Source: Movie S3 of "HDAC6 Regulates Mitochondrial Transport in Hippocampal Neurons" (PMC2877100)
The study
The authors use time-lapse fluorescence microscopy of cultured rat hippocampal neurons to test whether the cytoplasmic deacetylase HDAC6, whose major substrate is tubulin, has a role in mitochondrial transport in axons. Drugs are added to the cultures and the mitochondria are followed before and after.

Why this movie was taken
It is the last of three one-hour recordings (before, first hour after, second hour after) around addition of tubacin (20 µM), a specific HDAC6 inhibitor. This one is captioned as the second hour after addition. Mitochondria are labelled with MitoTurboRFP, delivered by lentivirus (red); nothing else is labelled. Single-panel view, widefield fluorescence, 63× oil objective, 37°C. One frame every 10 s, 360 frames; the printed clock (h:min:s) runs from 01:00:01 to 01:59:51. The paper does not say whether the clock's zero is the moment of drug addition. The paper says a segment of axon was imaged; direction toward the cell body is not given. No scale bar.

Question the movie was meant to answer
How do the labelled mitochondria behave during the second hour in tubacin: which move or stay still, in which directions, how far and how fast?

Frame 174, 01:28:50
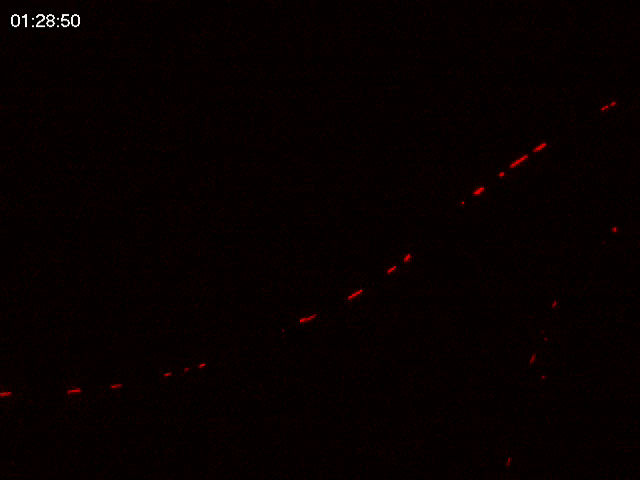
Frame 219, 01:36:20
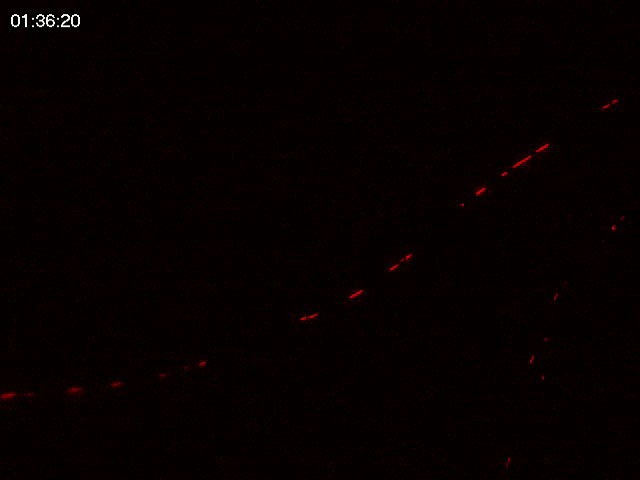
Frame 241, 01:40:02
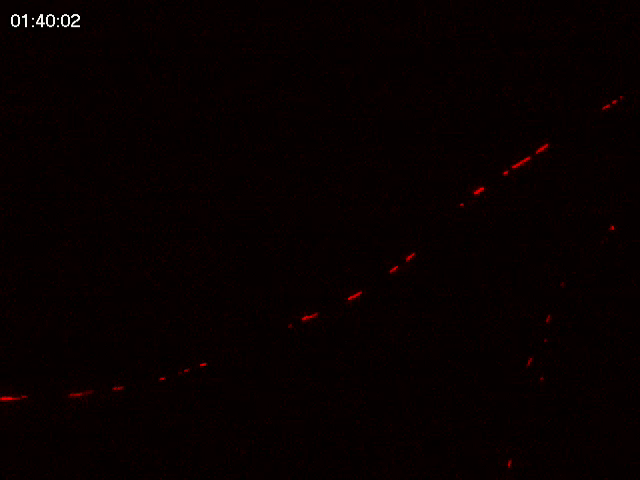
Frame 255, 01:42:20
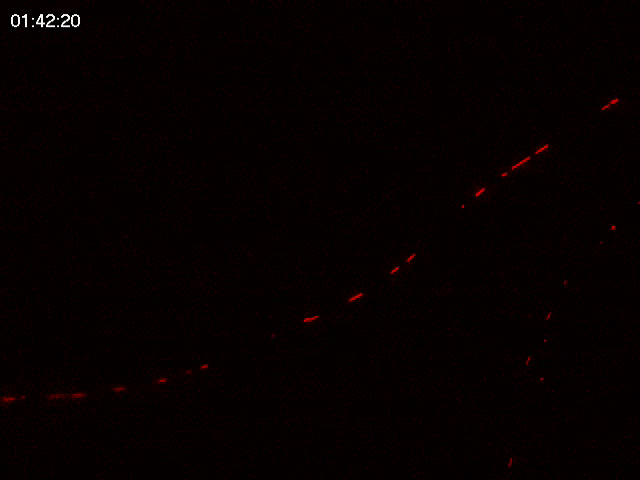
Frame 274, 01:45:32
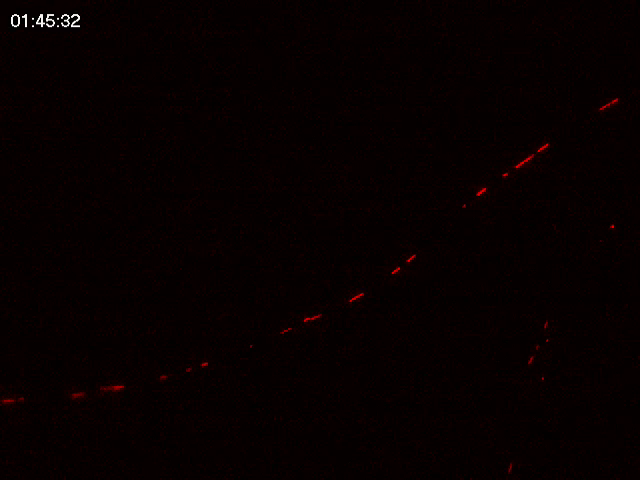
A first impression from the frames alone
A small mitochondrion paused for over 20 minutes leaves within about two minutes of contact with an incoming traveller. Seen: a small mitochondrion holds one spot at the group's edge from about 01:26:30 to 01:49:03. An inward traveller stops just short of it (01:48:33-01:48:41), then merges with it in outline. By 01:51:11 the joint outline has moved onto the next rod and nothing is left behind. Afterwards one rod-shaped organelle continues through the group. Established: passing travellers in this axon normally leave parked mitochondria where they were. Inference: contact may have released the paused organelle by fusion, tethering or sharing of active motors. If so, mobility can pass from one mitochondrion to another. Separate departures with coincident timing are still possible.

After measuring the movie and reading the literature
Passing mitochondrion seems to take a parked one
In one rat nerve-cell axon treated with tubacin, a tiny mitochondrion that had sat still for 22 minutes was met by a moving one and left its place about 90 seconds later, apparently together with it; this happened in only 1 of 8 passages examined, so the contact is not shown to be the cause.

What cannot be tested comes first. One colour gives no test of fusion, and a proper departure rate after contact could not be measured. The count I could make by eye speaks against a general rule: 1 of 8 passages past small mitochondria was followed by departure.

The event itself is real. A small mitochondrion appears beside a bright parked rod at frame 160 and holds one spot to frame 294, about 22 minutes. A traveller waits about 13 pixels short of it at frames 292-294, joins it in outline at 295, shuffles, and from 299 forms one longer body. This starts to leave at frame 304 and the site is empty from 308.

Did both leave? Probably. The site falls to background and the neighbouring rod is no brighter (10,620 before, 10,460 after). At first contact the joint signal, 4,886-5,459, is near the sum of the two. Resolved beyond the rod, the body is 13-14 pixels long (frames 318 and 321), against 9-11 for the traveller alone. I saw nothing separate during frames 299-326. Against this, later sums overshoot (6,600-6,900 against 5,100-5,400 expected), the rod signal had drifted by as much as the dot's own brightness, and the final group total is too low. Coupled departure is therefore favoured at about 70%, from one event.

Was contact the cause? Two other bodies passed the same dot without effect. The same traveller met an oppositely moving dot without taking it. In the pre-drug movie three passages past small bodies had no effect, and one small body left with no visible visitor. In the first tubacin hour a slow passage left a small mitochondrion in place. Contact is neither sufficient nor necessary for departure; I put causation here at about 25%.

The first reader's ending is wrong: the joint body reaches the long rod at frames 327-335 and is not seen to leave by frame 360. A second candidate in this movie is unresolved, and none of the four other movies, seen as kymographs, gave a clear repeat.

The paper's Fig. 1A seems to contain the trace, unmarked; the passages I read do not discuss it. Fusion between moving and stationary axonal mitochondria is established in fly, and about 1 in 14 contacts yields fusion in cortical neurons. The most relevant motility paper was unreadable. What remains new is one clear picture of a mover apparently removing a parked mitochondrion.

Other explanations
1. Coincident independent restart, moving abreast: about 18%. For: the dot took up its post by an apparent hop of at least 8 px in one frame; in S1 a small body parked about 100 frames leaves at frame 314 with no visible visitor. Against: 22 min parked, then 90 s from contact to departure, with no later separation.

2. Pushing without coupling: about 8%. For: the traveller came from behind. Against: it crossed four larger parked rods and an oppositely moving dot without displacing them, though those may lie on other tracks.

3. Dot left under the neighbouring rod: about 4%. For: a small body did hide under that rod after frame 76, and the rod's signal drifts. Against: rod 10,620 before, 10,460 after.

4. Optical artefact or splice: <3%. No duplicate frames, other parked rods stay in place.

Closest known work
Nearest, opened in passages: PMC4705540, Drosophila larval motor axons. Stationary and moving mitochondria regularly fuse and divide (27 of 35 events were stationary-moving), with complete and transient modes; intensity recovery of bleached stationary mitochondria coincided with passing movers. Same: mover meets stationary organelle, size and intensity change. Differs: fly, no tubacin, and no passage I read isolates a whole parked organelle being carried off. What is left as new is one illustrated example of that outcome, with fusion unproven.

PMC4798454 (opened): about 1 in 14 contacts gives fusion in cultured cortical neurons; broadly compatible with 1 of 8 here.

PMC8216566 (passages): model of exchange between pools by transient fusion or halting and restarting organelles; theory.

PMC13131547 (passages): collision and jamming model; no remobilisation in passages read.

PMC9626967 (passages): review citing kiss-and-run content exchange.

PMC2771091 (Liu et al. 2009, kiss-and-run and motility): not openly available, not read; it may already cover the idea.

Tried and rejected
Second candidate in S3: a dot docks at s~309 from about frame 296 and is not separate after a larger traveller passes at frames 320-326. Rod+dot fell from 12,501±140 to 11,543-11,793 and the traveller read 9,685 in the one clean frame against about 8,700 before, but the rod window returned to 12,262 at frames 346-360: unresolved, not counted.

Automatic passage count: failed, windows filled by parked rods; replaced by the small by-eye count.

Length of '14-16 px' beyond the rod: withdrawn. Those runs began inside the neighbouring rod; only frames 318 and 321 are resolved, at 13-14 px.

Group intensity to prove the pair stayed in the long rod: failed, falls short.

Dot budding from the rod at frame 160: unprovable; the total is constant and a small body had moved under that rod at about frame 76.

